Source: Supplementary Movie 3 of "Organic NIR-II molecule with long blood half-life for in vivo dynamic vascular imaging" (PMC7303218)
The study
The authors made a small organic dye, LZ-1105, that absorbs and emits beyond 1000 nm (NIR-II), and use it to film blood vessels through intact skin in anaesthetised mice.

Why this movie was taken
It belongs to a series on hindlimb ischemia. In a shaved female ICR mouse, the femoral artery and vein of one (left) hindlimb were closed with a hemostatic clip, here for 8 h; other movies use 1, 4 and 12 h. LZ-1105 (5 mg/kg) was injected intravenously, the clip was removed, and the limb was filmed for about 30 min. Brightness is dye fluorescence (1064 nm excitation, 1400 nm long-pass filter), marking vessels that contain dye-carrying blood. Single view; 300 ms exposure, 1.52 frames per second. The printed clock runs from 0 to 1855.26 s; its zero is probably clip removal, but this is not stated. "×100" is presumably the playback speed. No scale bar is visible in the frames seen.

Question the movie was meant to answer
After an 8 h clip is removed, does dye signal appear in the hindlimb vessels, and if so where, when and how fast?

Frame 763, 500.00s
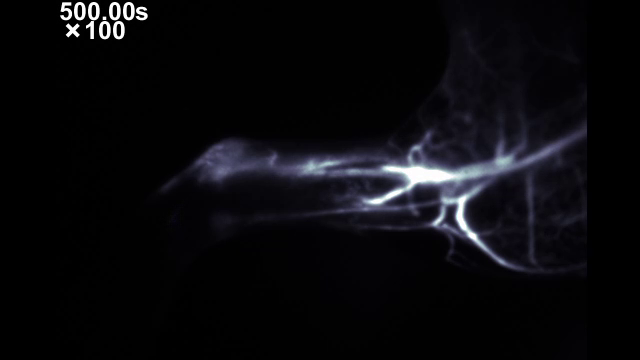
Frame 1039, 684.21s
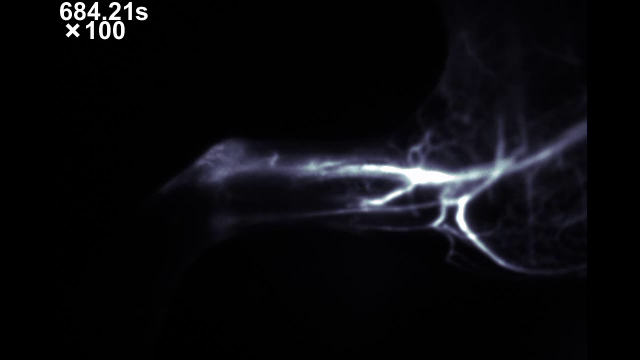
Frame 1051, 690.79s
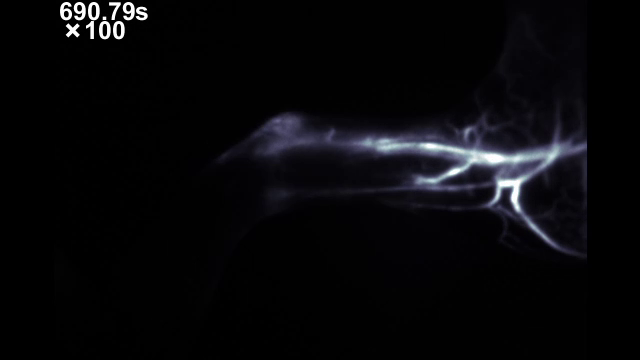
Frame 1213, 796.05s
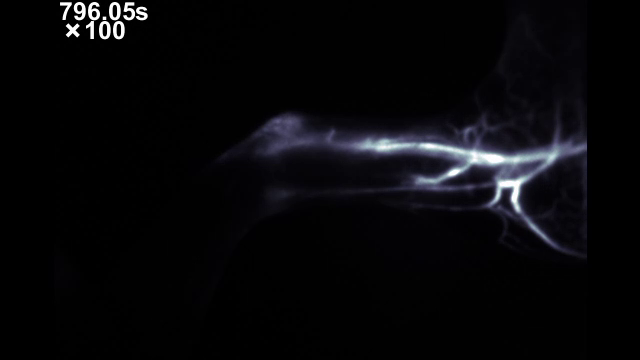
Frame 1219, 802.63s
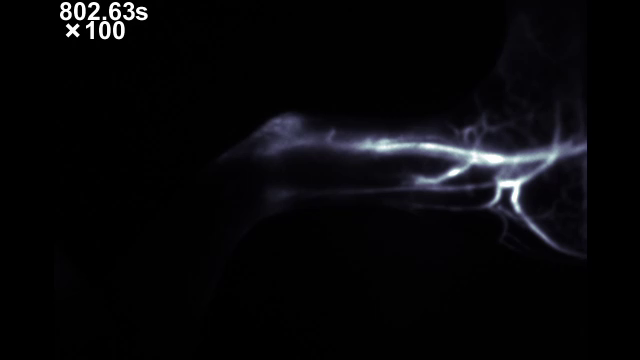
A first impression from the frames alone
The knee side branch seems to fill at least three times, not two. Seen: a short, fainter branch hangs from the same knee junction at about 424-530 s and fades by about 684 s. After correcting by eye for the limb shift at 687 s, its position matches the blunt branch that is lit by 957 s, gone by 1474 s and lit again by 1595 s. The notes treat the early branch as a separate vessel. Inference: one small vessel repeatedly opens and closes over several minutes in a post-ischemic limb. This fits slow vasomotor switching, or a vein collapsing and refilling, better than progressive reopening or plugging. Fluctuating dye-poor inflow is the main alternative.

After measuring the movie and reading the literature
Knee side branch fills three times after clamping
After an 8-hour clamp on a mouse leg was released, one short side vessel behind the knee lit up with dye three times and dimmed twice; in the one cycle where direction could be read, dye came in from the parent vessel and left from the far end, as if flow had reversed.

The first reader was right about what is visible. In one mouse, one short branch hanging from the oblique vessel behind the knee carries dye three times. The limb jumps at 684-687 s; template matching gives about 55 px right and 20 px up. Once corrected, early and late branches share parent and course, with the same lateral position to about 1 px. The signal rises from 0 to 47 by 530 s, falls to 7 by 900 s, reaches 145 by 1100 s, drops to 13 by 1474 s and returns to 65 by 1750 s. Glare does not explain it: the branch is a narrow peak that fades while its neighbours brighten.

The cause is untested. Blood-cell motion, diameter, valves and vessel type cannot be measured in this movie. Direction can be read in one filling of three and one emptying of two. In that cycle dye advances from the parent to the blunt end between about 911 and 970 s. The end clears first, near 1452 s, and the mouth last, near 1468 s. The parent then dims beside the mouth, and the dim zone travels along it. Dye-poor blood leaving the branch would look like this. Constriction alone, or dye-poor blood arriving from the parent, would not.

Two results speak against a simple story. By a fixed threshold, fillings 1 and 3 appear first in the distal part; the stem is dimmer and this is biased, but they cannot count as support. Dimming is also not confined to the branch: the oblique vessel and a trunk segment dim and recover too, the trunk starting earlier. A limb-wide change in dye-poor flow may drive the branch.

The 4 h movie holds one comparable case of 3 other movies: a bulb-ended stub fills from its parent, clears from its tip at 161-183 s and later refills. Its identity with this branch is unknown. The 1 h movie is too short, and in the 12 h movie knee branches never fill.

I favour flow reversal in that single cycle, with a closed venous valve as a plausible but unproven end point. Vasomotor switching and vein collapse, the reader's choices, fit less well, though neither is excluded.

The paper shows one-way fronts only. Valves resisting backflow are established (PMC10915029). What remains new is this branch's repeated filling and one reversed emptying; searches found no match. It is a modest caution: an advancing dye front after clip release need not be forward perfusion.

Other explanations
1. Wider dye-poor outflow or changing inflow across the limb, with the branch a passive part (about 20%). For: trunk and oblique also dim and recover; the oblique dips near 545 s, at the start of fade 1. Against, for emptying 2: the tip clears about 16 s before the mouth and the parent falls after it.
2. Arterial collateral with a moving meeting point (about 20%, overlaps with reversal). For: the dye-poor front moves along the oblique away from the knee. Against: broad, late-filling vessels look venous in the 1 h movie. Not separable here.
3. Vein collapse and refilling, the reader's second option (about 8%). For: squeezing could clear the tip first. Against: expelled dyed blood should not darken the parent, which falls 202 to 73 by the mouth.
4. Slow vasomotor opening and closing, the reader's first option (about 7%). Against: closure alone does not predict a dye-poor front in the parent. Diameter is unmeasured, and a remote resistance change could still drive reversal.
5. Glare, motion or scaling (below 3%): narrow fixed peak, low flanks.

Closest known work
PMC7303218 (source, opened): nearest. Same movies, one-way front speeds. Left as new: the repeated filling of this branch and one cycle with reversed emptying order.
PMC10915029 (opened): tight bileaflet valves stop back leak under adverse pressure, mainly lymphatic vessels with reference to mouse venous valves. Same candidate mechanism; no limb veins, dye or ischemia.
Abstract or listing only, not opened: PMC2626246 (ICG perfusion in mouse hindlimb ischemia, tissue level); PMC11797557 (flow in valve-pocket models, in vitro); PMC8202190 and PMC5829701 (surgically imposed retrograde venous flow in pigs); PMC12361817 (brain vasomotion 0.05-0.25 Hz, far faster).
Eight searches found no matching report; coverage is openly licensed titles and abstracts.

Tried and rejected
Rejected for the main cycle: glare, a different early vessel, global gain, dilution arriving from the parent. Tried without success: direction in episodes 1 and 3, first filling order of the oblique vessel (distal points rise as early as those near the knee), and the emptying survey in the 1 h and 12 h movies (flags not interpretable). The first survey run ran out of memory after the 8 h halves. No period is claimed from three onsets, and no mm/s speed without a scale bar.

